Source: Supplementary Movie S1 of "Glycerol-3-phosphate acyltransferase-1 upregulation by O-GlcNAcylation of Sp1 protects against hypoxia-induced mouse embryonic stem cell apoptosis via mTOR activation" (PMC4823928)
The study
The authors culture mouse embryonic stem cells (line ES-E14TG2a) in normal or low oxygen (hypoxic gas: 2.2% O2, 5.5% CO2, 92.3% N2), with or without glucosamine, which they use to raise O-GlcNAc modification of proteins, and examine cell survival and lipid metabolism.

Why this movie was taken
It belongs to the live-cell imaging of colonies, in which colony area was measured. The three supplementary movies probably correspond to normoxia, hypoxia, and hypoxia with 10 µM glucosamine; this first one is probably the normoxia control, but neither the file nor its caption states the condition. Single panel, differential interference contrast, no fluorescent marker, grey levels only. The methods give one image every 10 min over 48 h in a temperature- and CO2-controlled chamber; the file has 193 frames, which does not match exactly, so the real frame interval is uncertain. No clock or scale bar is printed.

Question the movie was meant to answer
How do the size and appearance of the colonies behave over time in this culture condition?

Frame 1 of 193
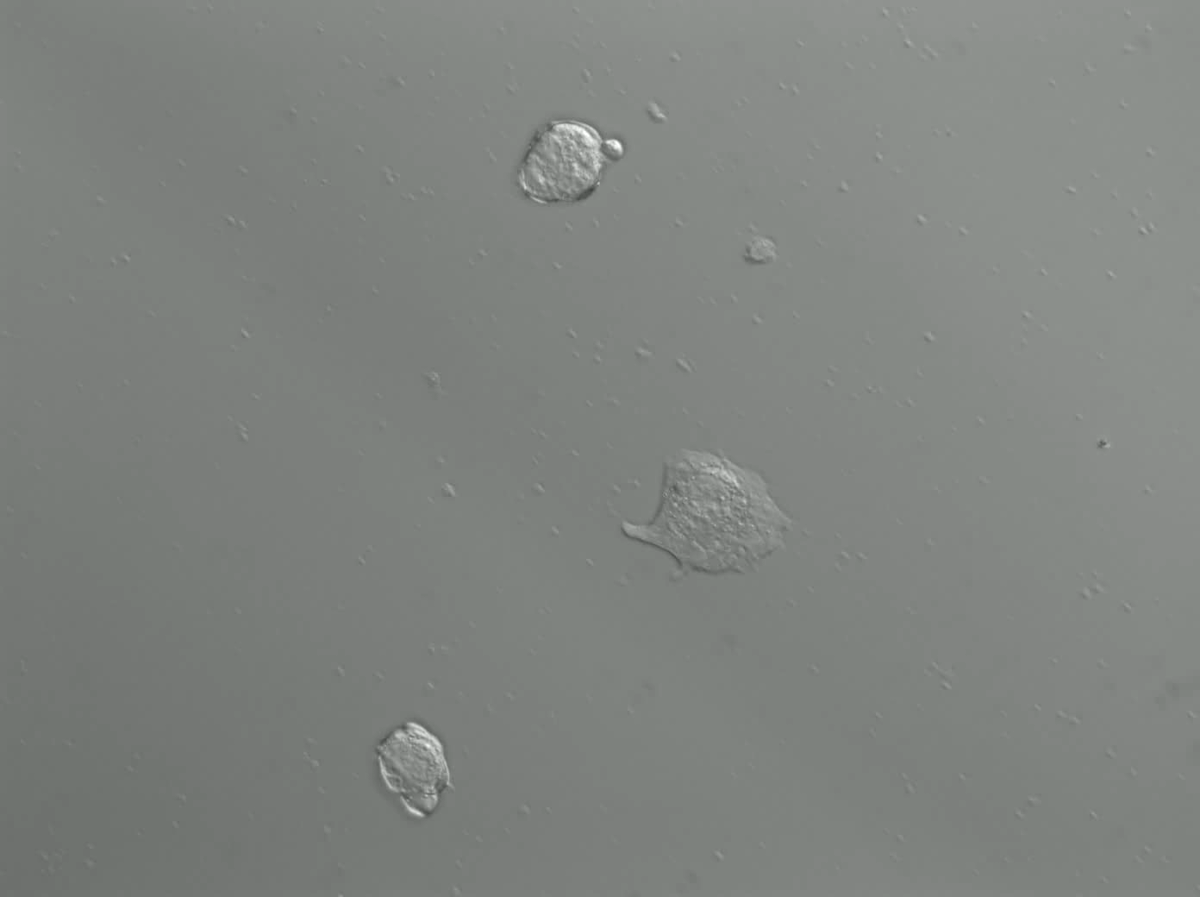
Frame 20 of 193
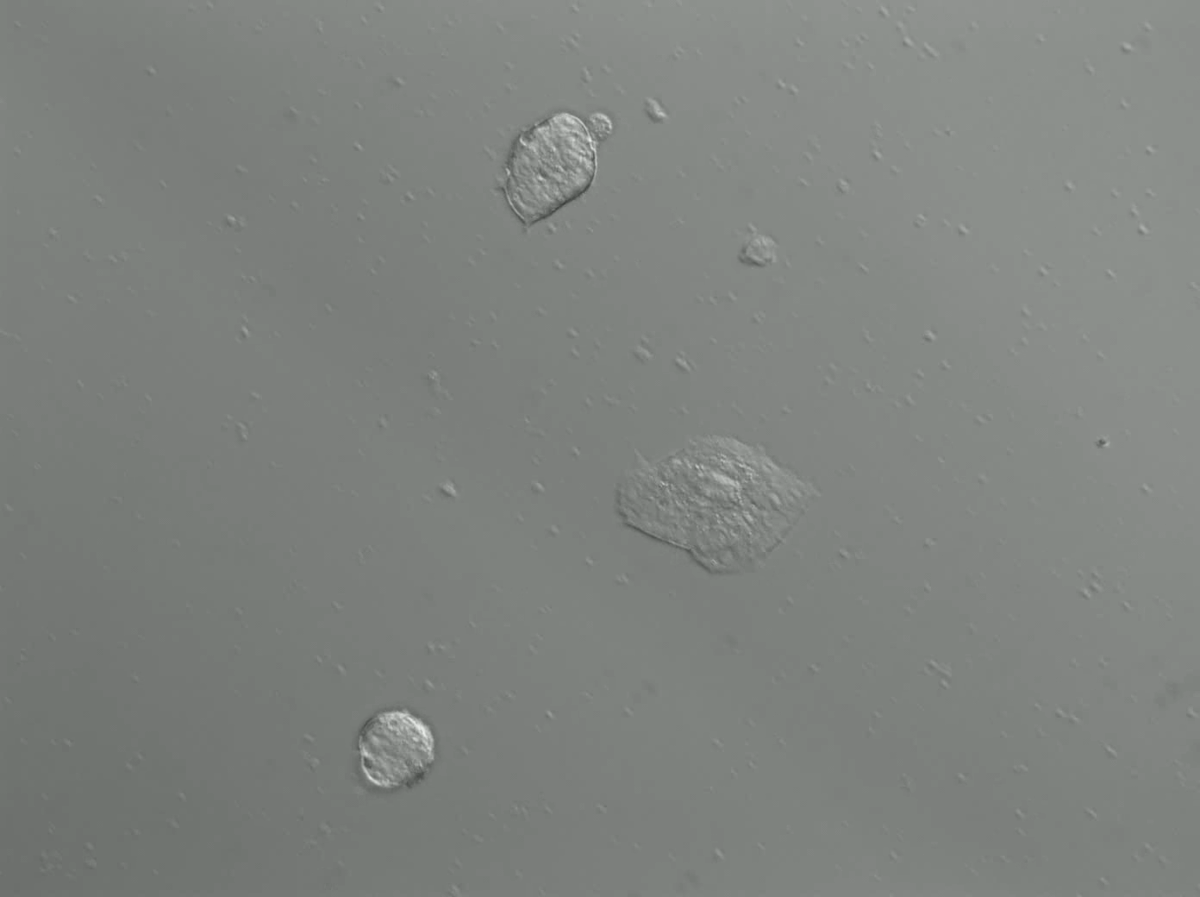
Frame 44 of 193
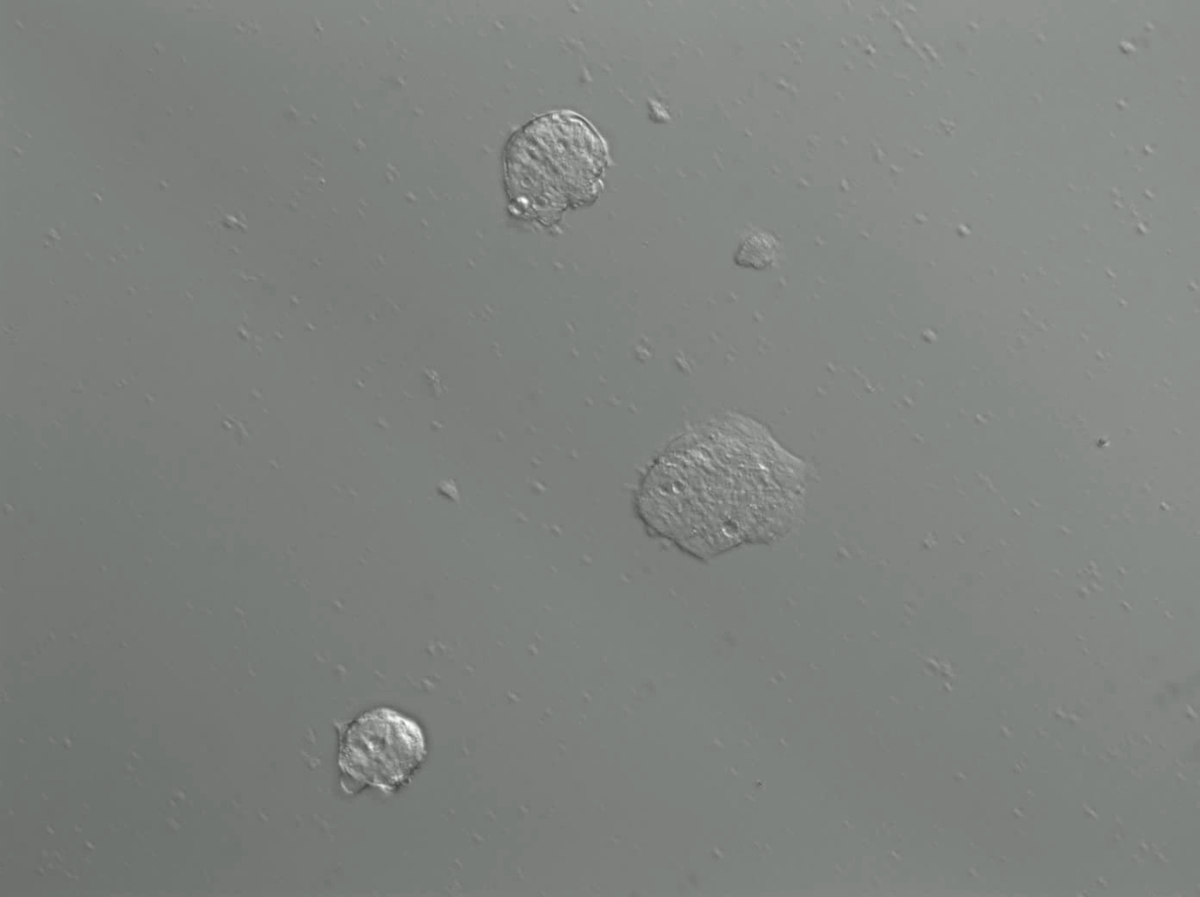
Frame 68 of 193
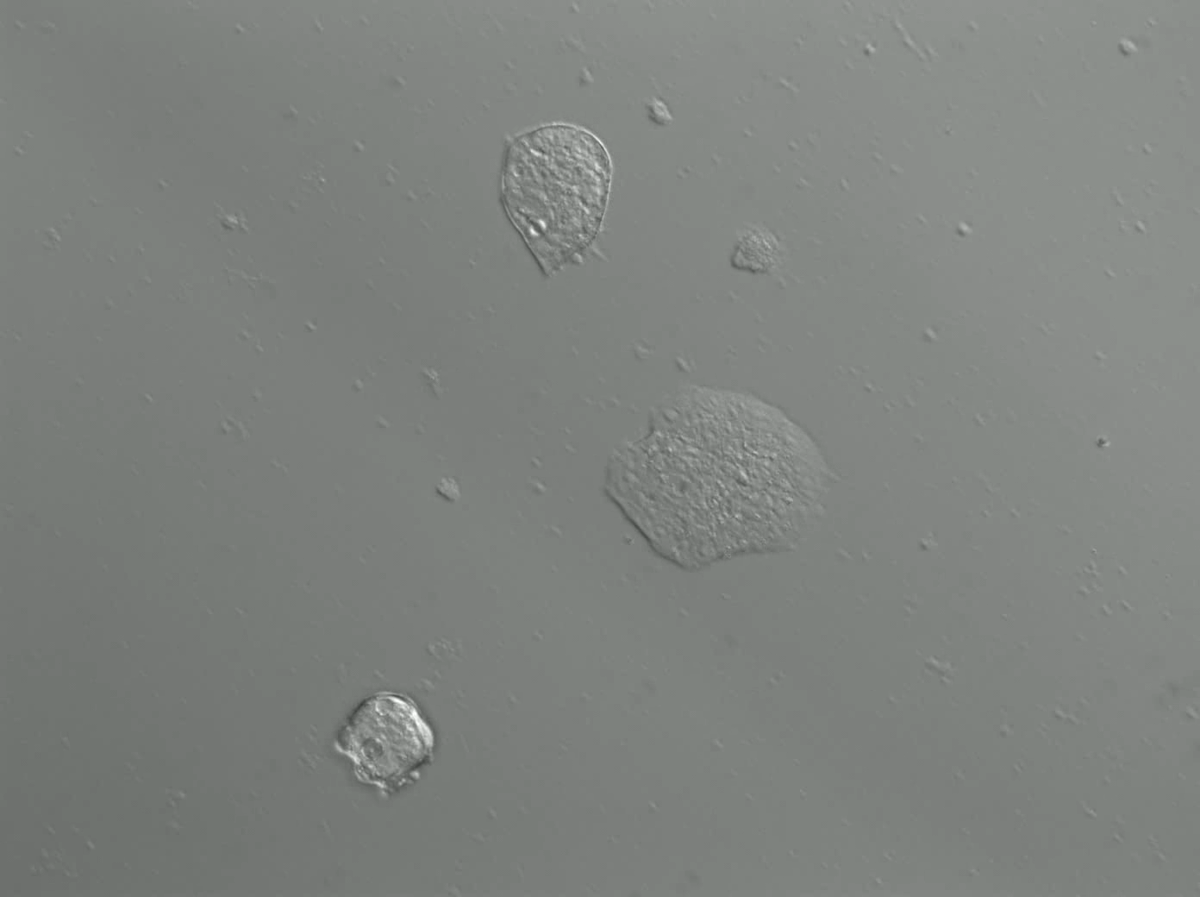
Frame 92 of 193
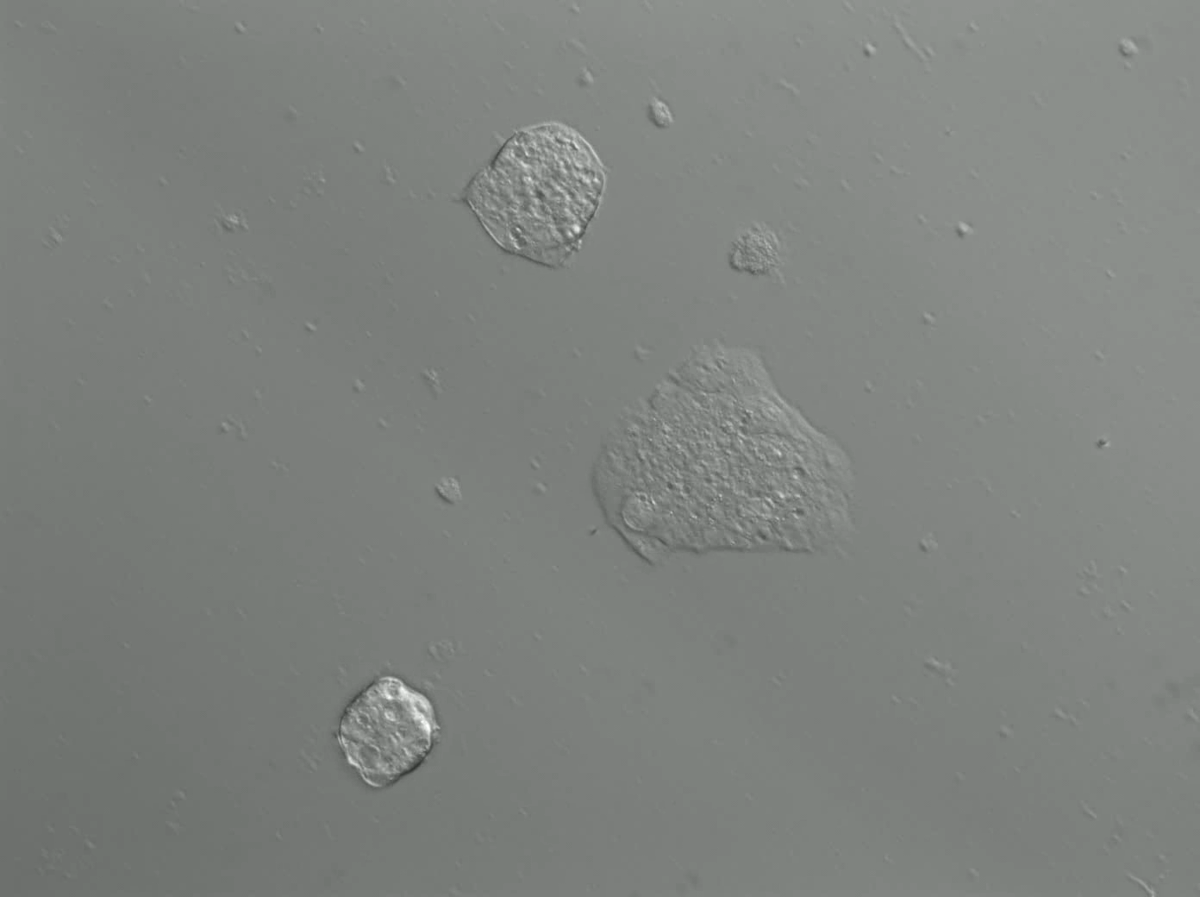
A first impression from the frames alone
Isolated granular bodies outside the colonies enlarge steadily without moving. Both bodies keep their position while their outline grows, roughly fourfold in area for the first and roughly sixfold for the second, and their surface becomes knobbly. A simple dead fragment should not keep growing. They could be slow microbial microcolonies, mineral or protein deposits, debris collectors, or single cells growing very slowly. Similar bodies were noted in the companion movies. If microbial or mineral, they would bear on medium chemistry and on any survival or lipid measurement from the same wells.

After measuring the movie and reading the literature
Stationary specks between stem-cell colonies enlarge; identity unknown
In all three films, most of the small granular bodies I followed between the stem-cell colonies (21 of 26, picked by eye) stay in place and enlarge over the recording, and the films cannot tell whether they are microbes, mineral-protein deposits, collected debris or swelling fragments.

What these bodies are cannot be settled here: stains, microbial culture and cell-free wells are needed, and no tool calls remain.

What is seen is that small granular bodies between the colonies stay in place and enlarge. Of 26 that I followed in three movies, 21 enlarged, 4 stayed flat and 1 was lost. I picked most because they were visible at the end, so this is not a rate for all specks, many of which vanish. The two bodies named by the first reader grew 3.3-fold and 5.6-fold, close to its estimate. Flat bodies lie beside growing ones in S2 and S3, so focus or display drift is not the main cause there; S1 lacks an equally safe control.

Two measurements bear on cause, and both are mixed. First, patches inside the bodies move apart in 4 of 5 growing bodies tested. In the main body, the only one with a clear interior, this matches its outline early (3.7% against about 3.8% per ten frames) but falls short later (1.0-1.2% against about 1.8%). One S3 body shows none (0.6+/-0.7%). So rim addition alone does not explain most of those tested, but it may explain some. Second, total optical contrast rises in 13 of 13 growers and 0 of 4 flat bodies, yet it lags area in 11 of 13 and mean contrast falls in 4 of 13. Some loosening or swelling is therefore possible.

I rank slow non-motile microcolonies first, at about 35%. Growth in place and interior stretch favour them; slow doubling (about 14-23 h in area) and a preference for exponential growth in only 9 of 21 bodies count against them. Mineral-protein deposits (25%) are supported by near-saturated medium and similar published shapes. Debris capture (20%) is supported by disappearing specks and occasional mergers. Swelling (15%) is supported by the contrast lag. Ordinary mouse cells are unlikely, since body texture is nearly static over ten minutes while colony texture is not.

The paper passages read and Fig. 2c, which shows the experiment, do not report the bodies. Figs 1, 3, 5, 6 and Supplementary Figs S1, S3-S6 were not opened. The nearest opened paper, PMC2636888, describes life-like mineral particles in culture medium; only the occurrence in these dishes is new. Bodies appear in all three movies, whose conditions are inferred from Fig. 2c, and nothing here shows an effect on the paper's measurements.

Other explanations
1. Mineral-protein (calcium phosphate/apatite) deposits, about 25%. FOR: DMEM is near calcium-phosphate saturation and serum granulations form round particles, clumps and granular patches; area-linear growth is preferred in 12 of 21; round bodies in S3, one of which (763,213) shows no measurable interior stretch, as rim deposition would give. AGAINST: interior stretch in 4 of 5; larger S1 bodies tend to gain more radius (rho 0.77, p 0.07, n=6, not significant).
2. Debris capture, about 20%. FOR: 12-56% of specks are not refound in place one frame later; S1 speck density falls as bodies grow; some area steps look like mergers (S3 (724,518), S2 (617,178)). AGAINST: smooth growth between steps; interior stretch. The needed test, following single captures, was not done.
3. Swelling, loosening or flattening of a dead fragment or gel, about 15%. FOR: interior stretch; integrated contrast lags area in 11 of 13; mean gradient falls in 4 of 13. AGAINST: integrated contrast still rises in 13 of 13, though it is only a proxy for mass and is affected by texture.
4. Slow-growing single mouse cells, about 3%: near-static texture on the 10-min scale and no division seen in the frames viewed.
5. Focus, gain or threshold drift as the main cause, about 2%: flat neighbours in S2 and S3.

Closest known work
Nearest opened: PMC2636888 (passages), putative nanobacteria in DMEM with serum are mineral-protein particles. Same: increasing particles in culture medium that look alive. Differs: weeks of incubation or added ions; no stem cells; no tracking of single bodies in the passages read.
PMC2673041 (opened, passages): serum granulations form round particles, clumps and granular patches. Same: morphology class. Differs: ion-loaded serum.
Not opened, abstracts only: PMC2882339 and PMC4227065, slow mycobacterial microcolonies imaged repeatedly in deliberate culture; PMC3439989, contamination of granulosa-cell cultures.
What is left as new: only the occurrence of enlarging bodies in these three dishes, with their growth measurements.

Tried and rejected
Growth-law fits: indecisive, exponential in 9 of 21. First segmentation jumped when fragments merged; in S3 it showed several growers as flat or falling, e.g. (665,672) and (457,328), so small-body areas depend on threshold. Whole-body scale search: above 2 s.e.m. in 9 of 10 growers and near zero in 2 controls, but it overshot the outline about twofold in some ((450,490) 7.8% vs ~3.9%; (1128,48) 5.9% vs ~2.5%), so it is not used quantitatively. Distance to the spread colony versus growth rate: rho -0.71, p 0.11, n=6, not significant. Late haze as proof of microbes: rejected, since colonies break up then. Earlier wording that contrast is not diluted is withdrawn: it held in 9 of 13 by mean gradient and only 2 of 13 by integrated gradient versus area.

